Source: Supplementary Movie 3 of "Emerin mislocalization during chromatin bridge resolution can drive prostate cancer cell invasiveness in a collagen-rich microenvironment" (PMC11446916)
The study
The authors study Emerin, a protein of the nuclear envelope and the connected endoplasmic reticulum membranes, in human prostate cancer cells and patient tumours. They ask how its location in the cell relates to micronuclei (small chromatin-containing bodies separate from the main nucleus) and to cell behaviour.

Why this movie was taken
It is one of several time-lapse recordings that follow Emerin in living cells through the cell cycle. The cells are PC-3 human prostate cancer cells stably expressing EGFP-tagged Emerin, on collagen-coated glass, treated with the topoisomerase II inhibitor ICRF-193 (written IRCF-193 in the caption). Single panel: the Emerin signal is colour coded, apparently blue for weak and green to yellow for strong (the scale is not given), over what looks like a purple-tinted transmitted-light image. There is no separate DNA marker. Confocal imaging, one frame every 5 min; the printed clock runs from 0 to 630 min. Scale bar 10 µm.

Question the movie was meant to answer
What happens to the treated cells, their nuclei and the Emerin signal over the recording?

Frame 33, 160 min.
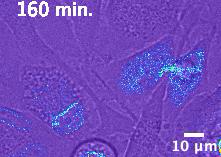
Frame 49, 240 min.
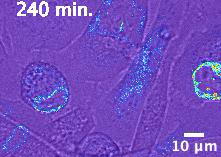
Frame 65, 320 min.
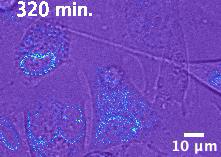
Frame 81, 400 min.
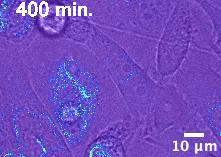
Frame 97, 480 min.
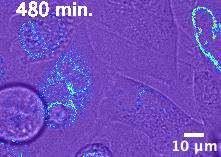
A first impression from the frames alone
An Emerin-rich link outlives the cleavage furrow and persists as an internal tie for hours. Seen: an Emerin strand joins the daughters from 110 min and is continuous with the rim of one daughter near 120-125 min. It becomes broad at 160 min and an internal strut by 180 min. Lines or struts brighter than cytoplasm recur between the nuclei at 375, 450-500 and 520 min. Established: topoisomerase II block leaves sister chromatids entangled. Inference: an envelope-wrapped chromatin bridge may have survived furrow regression and kept two nuclei physically coupled in one cytoplasm. Alternatives are a midbody-associated membrane stack early on and a fold or shared nuclear edge later.

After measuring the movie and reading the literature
Failed division may leave nuclei briefly linked
In one drug-treated cancer cell whose division failed, an Emerin strand joined the daughters, and hours later the twin nuclei carried facing Emerin spots with signal between them that faded about seven hours after mitosis, though a real link was not proven.

First, what this movie cannot decide. It has no DNA marker, shows one cell whose division fails, and is too dim at about 245-340 min to follow any link. A direct test for a distinct late strand was not passed: between the late nodes, signal ranked above 0.8 of other directions in only 3 of 11 frames (435-485 min) and 0 of 9 (490-530 min). Those directions include bright rims, so the test is harsh, but it lowers confidence.

What is seen is still clear. The cell divides at about 90 min under a topoisomerase II blocker. A bright Emerin strand joins the daughters at 110-120 min and runs into one nuclear rim. It thins, the daughters merge at 155-170 min, and a bright bar then a two-lobed strut lies between the nuclei. The first reader saw this correctly. The paper reports it: Fig. 3a shows this cell, calls the strand a chromatin bridge, and says short bridges often end in binucleate cells.

The later lines were partly misread. The long line at 360-450 min is mostly the rim of the upper nucleus, which later closes into a full outline. The smaller feature is a pair of bright nodes, one on each nucleus, facing each other. Signal midway between them exceeded parallel side lines in 18 of 20 frames at 435-530 min and 1 of 20 from 535 min. The drop holds at matched spacing, median 32 against 0.5 units, and cell brightness does not fall. Frames are correlated and the split was chosen after looking. Spacing also widened, from 5.7 um at 490-505 min to 10.2 um at 560-580 min.

A residual bridge that faded about 7.4 h after anaphase is possible, at about 35%. Two nearby rims plus blur are at least as likely, about 40%; a centrosome between the nuclei is a third choice. Mechanical coupling is unsupported: there was no abrupt recoil, and the nodes kept facing each other for 95 min after the signal went.

Movie 1 shows a similar bright strand, Movie 2 only a faint connector; neither followed cell becomes binucleate, so the late feature is untested elsewhere. Movie 2's bystander shows how a shared nuclear edge can mimic a strut.

Long-lived bridges and bridge-induced binucleation are known. What remains is a single late record, after the paper's panels end at 250 min under 'resolution'. It deserves a repeat with DNA and centrosome markers, not a claim.

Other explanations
1. Two nearby rims plus node blur, no late bridge: about 40%. For: the direction test; the long line is a rim; signal is highest when spacing is smallest; Movie 2's bystander has a shared bright edge between abutting nuclei. Against: the drop persists at matched spacing and after allowing for spacing.
2. Centrosome or endomembrane cluster between the nuclei, drawing Emerin to facing sites: about 20%. For: facing persists after the signal fades; emerin is linked to centrosome placement (abstracts only). Against: two nodes, one on each rim. No centrosome marker.
3. Midbody membrane: about 10% for the early strand, under 5% late. Against: rim continuity; Movie 1's strand ends in an Emerin-rich body.
4. Link still present out of plane after 535 min, whatever it is: about 20%. Cell brightness is unchanged, but that cannot exclude a thin strand leaving the plane.
5. Display or compression artefact: under 5% for the nodes, which persist over many frames.

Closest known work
Nearest opened paper: PMC11446916 (source), same cell, same bridge and binucleation; only the record after 250 min is left as new, and its meaning is uncertain.
PMC7347108 (opened): bridges, including ICRF-193-induced, persist many hours into interphase, followed with GFP-BAF; extension and actomyosin force promote breakage. Same persistence; those bridges mostly join separate cells.
PMC4686863 (opened): ICRF-193 with PICH loss gives bulky or ultrafine bridges, aborted cytokinesis and binucleation. Same route; passages read do not follow envelope links hours later.
PMC8505897 (opened): bridges can cause furrow regression; some remain unbroken as nucleoplasmic bridges.
PMC12217976 (opened): furrow regression and binucleation are a stated outcome of unresolved bridges.
PMC7602810 (abstract only): damage scored in cytokinesis-blocked binucleate cells; nucleoplasmic bridges there are an established readout (prior knowledge).
PMC12528419 (abstract only): LINC proteins at bridge bases under tension.
PMC13743039 (abstract only): unresolved bridges give binucleate syncytia in worms.

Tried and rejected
Long line at 360-450 min as an internal tie: rejected, it becomes the upper nucleus's rim. Continuous tracking at 245-340 min: not possible. Direction/halo test for a distinct late strand: not passed. Movie 1 positive control: worked in 4 of 7 frames. Node tracking before about frame 83 unreliable in some frames. Focus loss at 535 min: not supported. Constant spacing across the loss: I first stated this from 530 min onward; wrong over the longer window, spacing widens from 5.7 to 10.2 um. Duplicate frames: none, differences 12.7-18.3. Searches found no direct match. Could not be run: DNA, lamin, BAF or centrosome marker, z-stack, untreated control, second binucleating cell.

